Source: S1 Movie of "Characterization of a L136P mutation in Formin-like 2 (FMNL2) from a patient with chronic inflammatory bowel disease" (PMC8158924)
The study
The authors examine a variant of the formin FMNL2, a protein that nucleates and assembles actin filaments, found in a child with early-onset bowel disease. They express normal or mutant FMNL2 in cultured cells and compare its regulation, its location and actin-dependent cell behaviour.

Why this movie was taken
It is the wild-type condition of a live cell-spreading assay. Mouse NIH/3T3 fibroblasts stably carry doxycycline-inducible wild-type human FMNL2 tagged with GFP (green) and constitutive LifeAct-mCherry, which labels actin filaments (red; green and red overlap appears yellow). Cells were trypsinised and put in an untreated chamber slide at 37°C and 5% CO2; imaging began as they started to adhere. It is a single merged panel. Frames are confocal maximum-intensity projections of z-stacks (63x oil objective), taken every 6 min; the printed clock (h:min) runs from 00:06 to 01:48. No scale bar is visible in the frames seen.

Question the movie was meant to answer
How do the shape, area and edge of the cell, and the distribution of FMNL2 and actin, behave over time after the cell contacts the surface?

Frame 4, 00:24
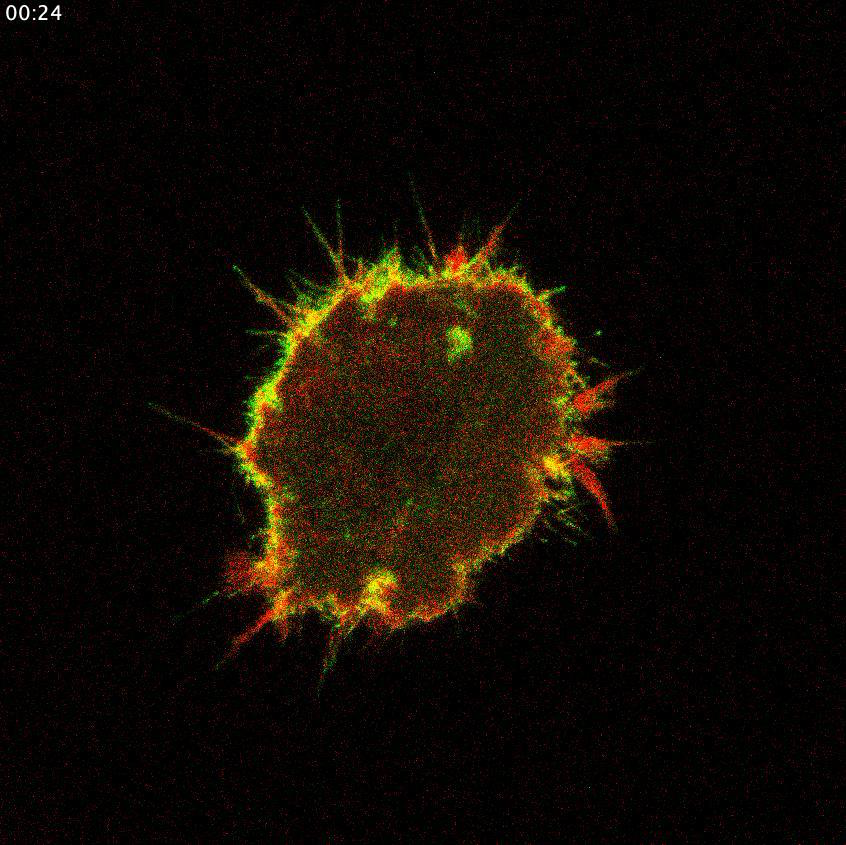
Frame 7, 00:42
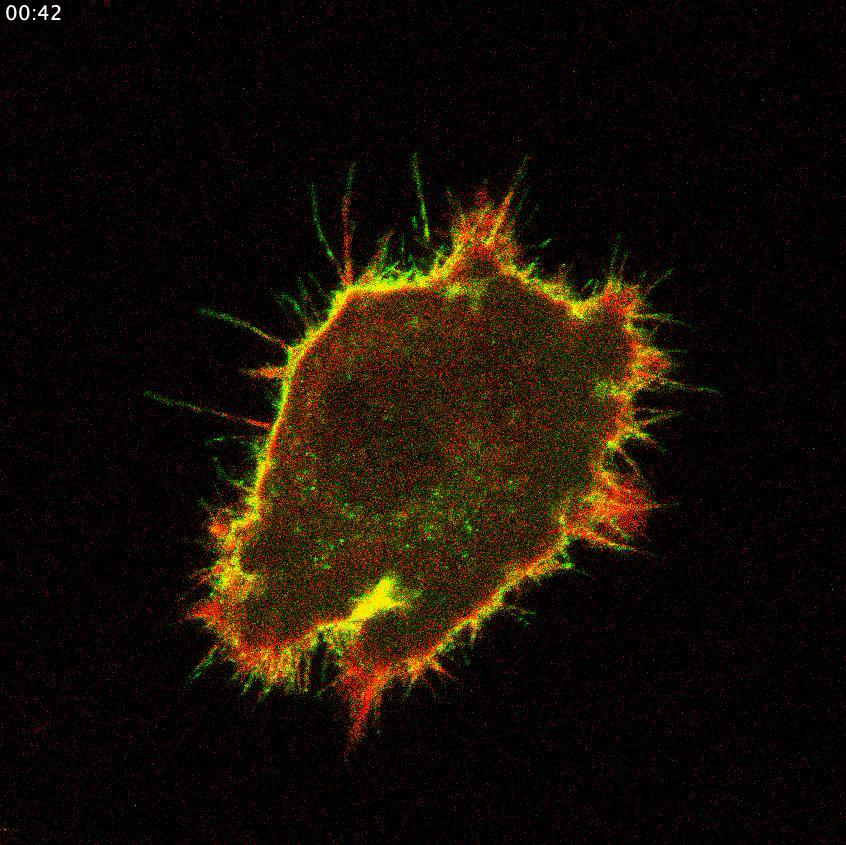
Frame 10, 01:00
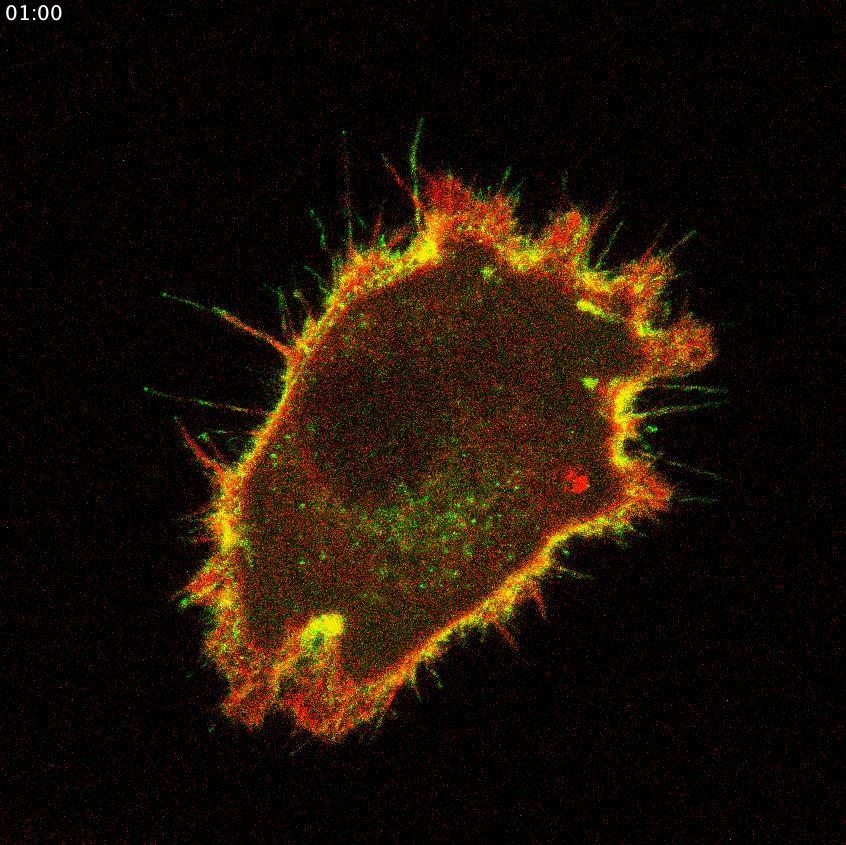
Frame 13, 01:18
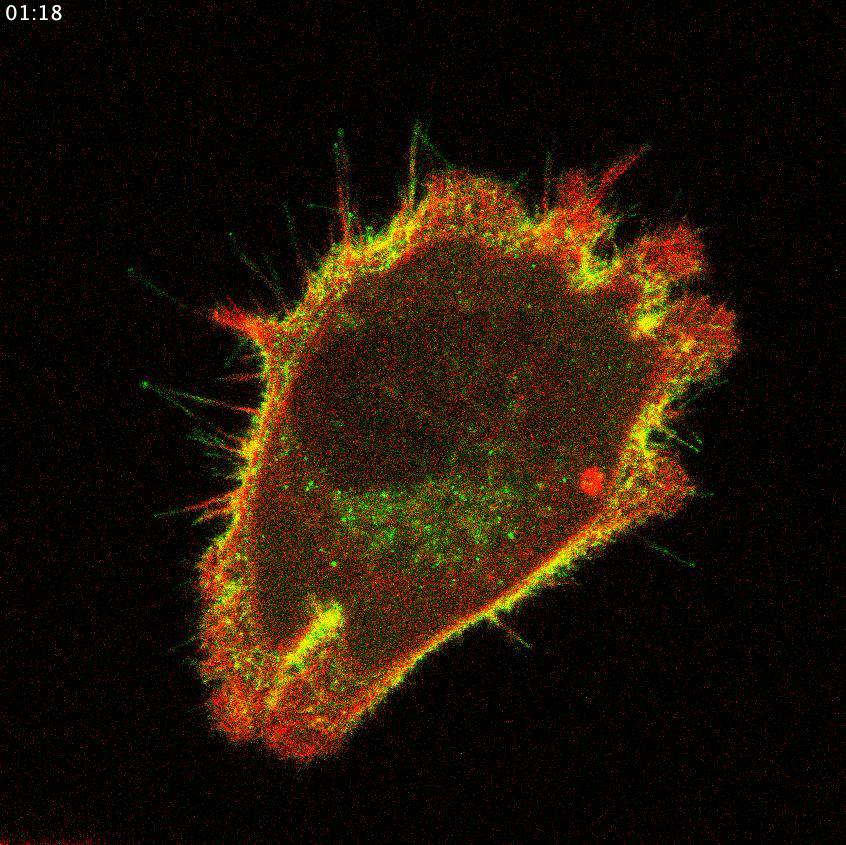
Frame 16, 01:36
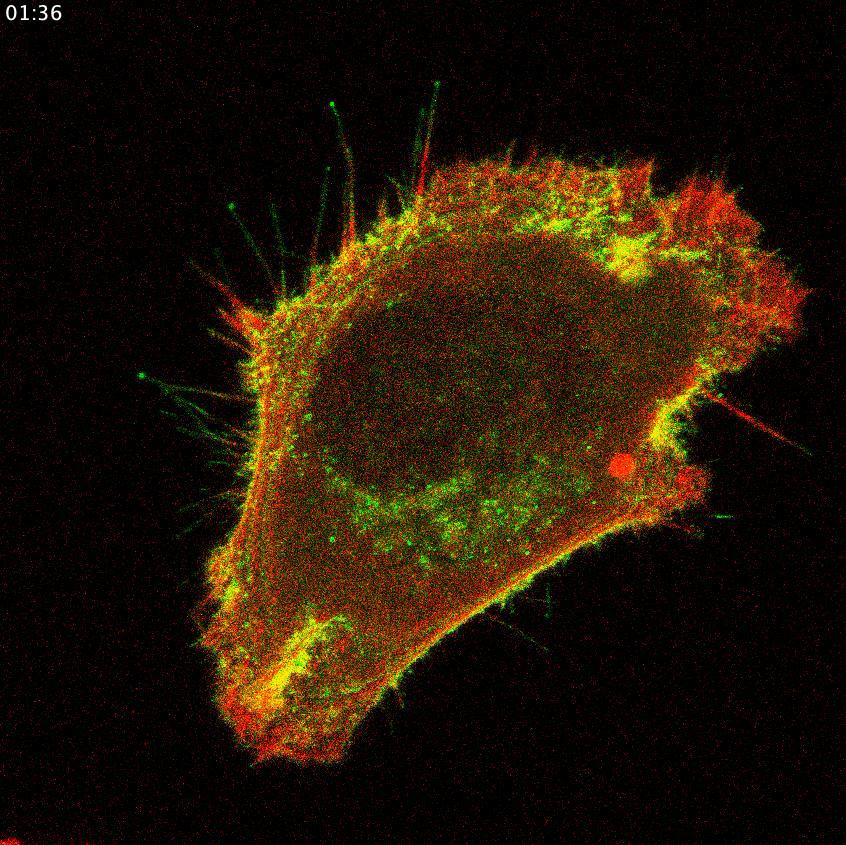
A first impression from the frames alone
A filopodial tip site stays nearly fixed for most of the movie. Seen: from about 00:24 to 01:48 a thin process on this flank ends at almost the same place, with only slow drift, while the cell body and border change greatly. In later frames the tip carries an FMNL2 dot. The notes described stability over only 18 min. Known: many exploratory filopodia last minutes, while adherent ones last longer. Inference: this is a long-lived substrate anchor, perhaps stabilised by tip adhesion, or successive filopodia reuse one track or adhesive spot.

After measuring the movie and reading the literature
One cell feeler stays nearly still for 90 minutes
In one spreading fibroblast making extra FMNL2, one of four long feelers that were tracked kept its tip in nearly the same place for about 90 minutes while the cell roughly doubled in area; whether the tip was stuck to the dish was not tested.

Whether the tip was attached to the dish cannot be tested here: there is no adhesion marker, no landmark on the dish, frames are 6 min apart and the projection hides height. The one indirect test that could be run, comparing tips with their nearest cell edge, came out partly against attachment.

Filopodia are thin actin feelers; most are brief, and those that grip the matrix last longer. One of four long filopodia tracked in this cell is nearly fixed. It is visible in 16 of 16 frames from 00:18 to 01:48, and its tip wandered 13.6 px rms, about 1.4 um on a scale read from Fig 3c. The cell meanwhile grew 2.2-fold. The other three wandered 32-39 px. Two of those also lasted 84 min, so long life is shared and only the stillness is particular.

From 01:00 the frame's own movement can be subtracted. The tip's sideways scatter is then 1.4 px against 5.8 px in both comparison tips, and it stays within about 3 px for 24 min. It is not rigid: at 01:30 it jumped 1.8 um outward, then settled about 1 um from its old place. Before 01:00 the correction is unreliable, and applying it anyway makes the tip look less fixed (18.1 px rms, though still below the others).

Two measurements weaken the anchor reading. Each of the three tips followed to the end moved about as far as its own nearest edge, so this tip may be still because the cell hardly advanced there. And its FMNL2 dot, which brightened sixfold, is not special: two advancing tips brightened as well, and its ratio to the shaft did not rise after 01:00.

I still favour a single filopodium attached near its end, at about 50%, mainly because of the tiny sideways scatter. A stiff unattached filopodium at a stationary edge is the main rival (30%), then serial filopodia on one spot (17%), for which the convergence of one neighbour at 01:12-01:36 is suggestive. The mutant movie is one cell at another scale and decides nothing.

The paper counts filopodia and notes tip FMNL2, and Fig 3c shows this same cell; I found no lifetimes or tip tracks. The supplement page opened holds blots. The nearest paper already shows contact-stabilised fibroblast filopodia whose adhesions last over 10-20 min. What is left is one longer example, in one cell.

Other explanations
1. Unattached but stiff, stable filopodium at a locally stationary edge: ~30%. For: tip-to-edge net moves match in A, C and D; C and D live as long while advancing; extension at f15. Against: A's very small sideways scatter; the edge measure is coarse.
2. Successive filopodia reusing one spot or track: ~17%. For: 6 min gaps; base steps up to ~22 px; a neighbour converges on the tip f12-16; dot intensity dips at f6-7 and f14. Against: shaft missing in 0 of 16 frames; dot never disappears after f5.
3. Artefact: ~3%. Frames differ, shift was measured for f10-18, other tips move. Focus or flattening could contribute to dot brightening; the shaft also rose 1.9-fold.

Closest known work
Nearest: PMC4167701 (opened at passages). Spreading REF52 and HFF fibroblasts: filopodia contact the substrate at the tip, adhesions once mature generally last >10 min, some >20 min; contact with matrix stabilises filopodia, non-adherent ones bend, move along the edge and fuse. Same: spreading fibroblast, fixed tip. Differs: integrin imaged, fibronectin coating, no FMNL2. Left as new: only the ~90 min span in one FMNL2-overexpressing cell, and the FMNL2 dot on that tip.
PMC10046779 (opened): FMNL2-GFP at tips of rapidly elongating filopodia (MCF10A); here on a tip that hardly advances.
PMC6689027 (opened): myosin-X filopodia; 45 of 54 with basal myosin IIA outlast 240 s; formin activity needed for adhesion.
PMC6345628 (opened): paxillin in stable filopodia; p130Cas needed for stability.
PMC8456781 (opened): MYO10 FERM needed for active integrin at tips and attachment.
PMC5651867 (opened): integrin gathers at tips before a second extension.
PMC7882613 (opened) and PMC9579038 (opened): FMNL filopodia; no filopodial lifetimes found in the passages searched.

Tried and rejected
Whole-frame phase correlation for drift: dominated by cell growth. Five-window matching before f10: windows disagree by tens of px, so not trusted, though its result (A rms 18.1 px, f5-13) is reported as adverse. Red particle as landmark: inside the cell and moves separately; its first tracking lost it at f16-18. Another cell's corner: intermittent. Automatic shaft angle f14-18: picks the second filopodium or fails. My earlier argument that the dot never resets: weakened by dips and by brightening of C and D. S2 as a control: not fair.

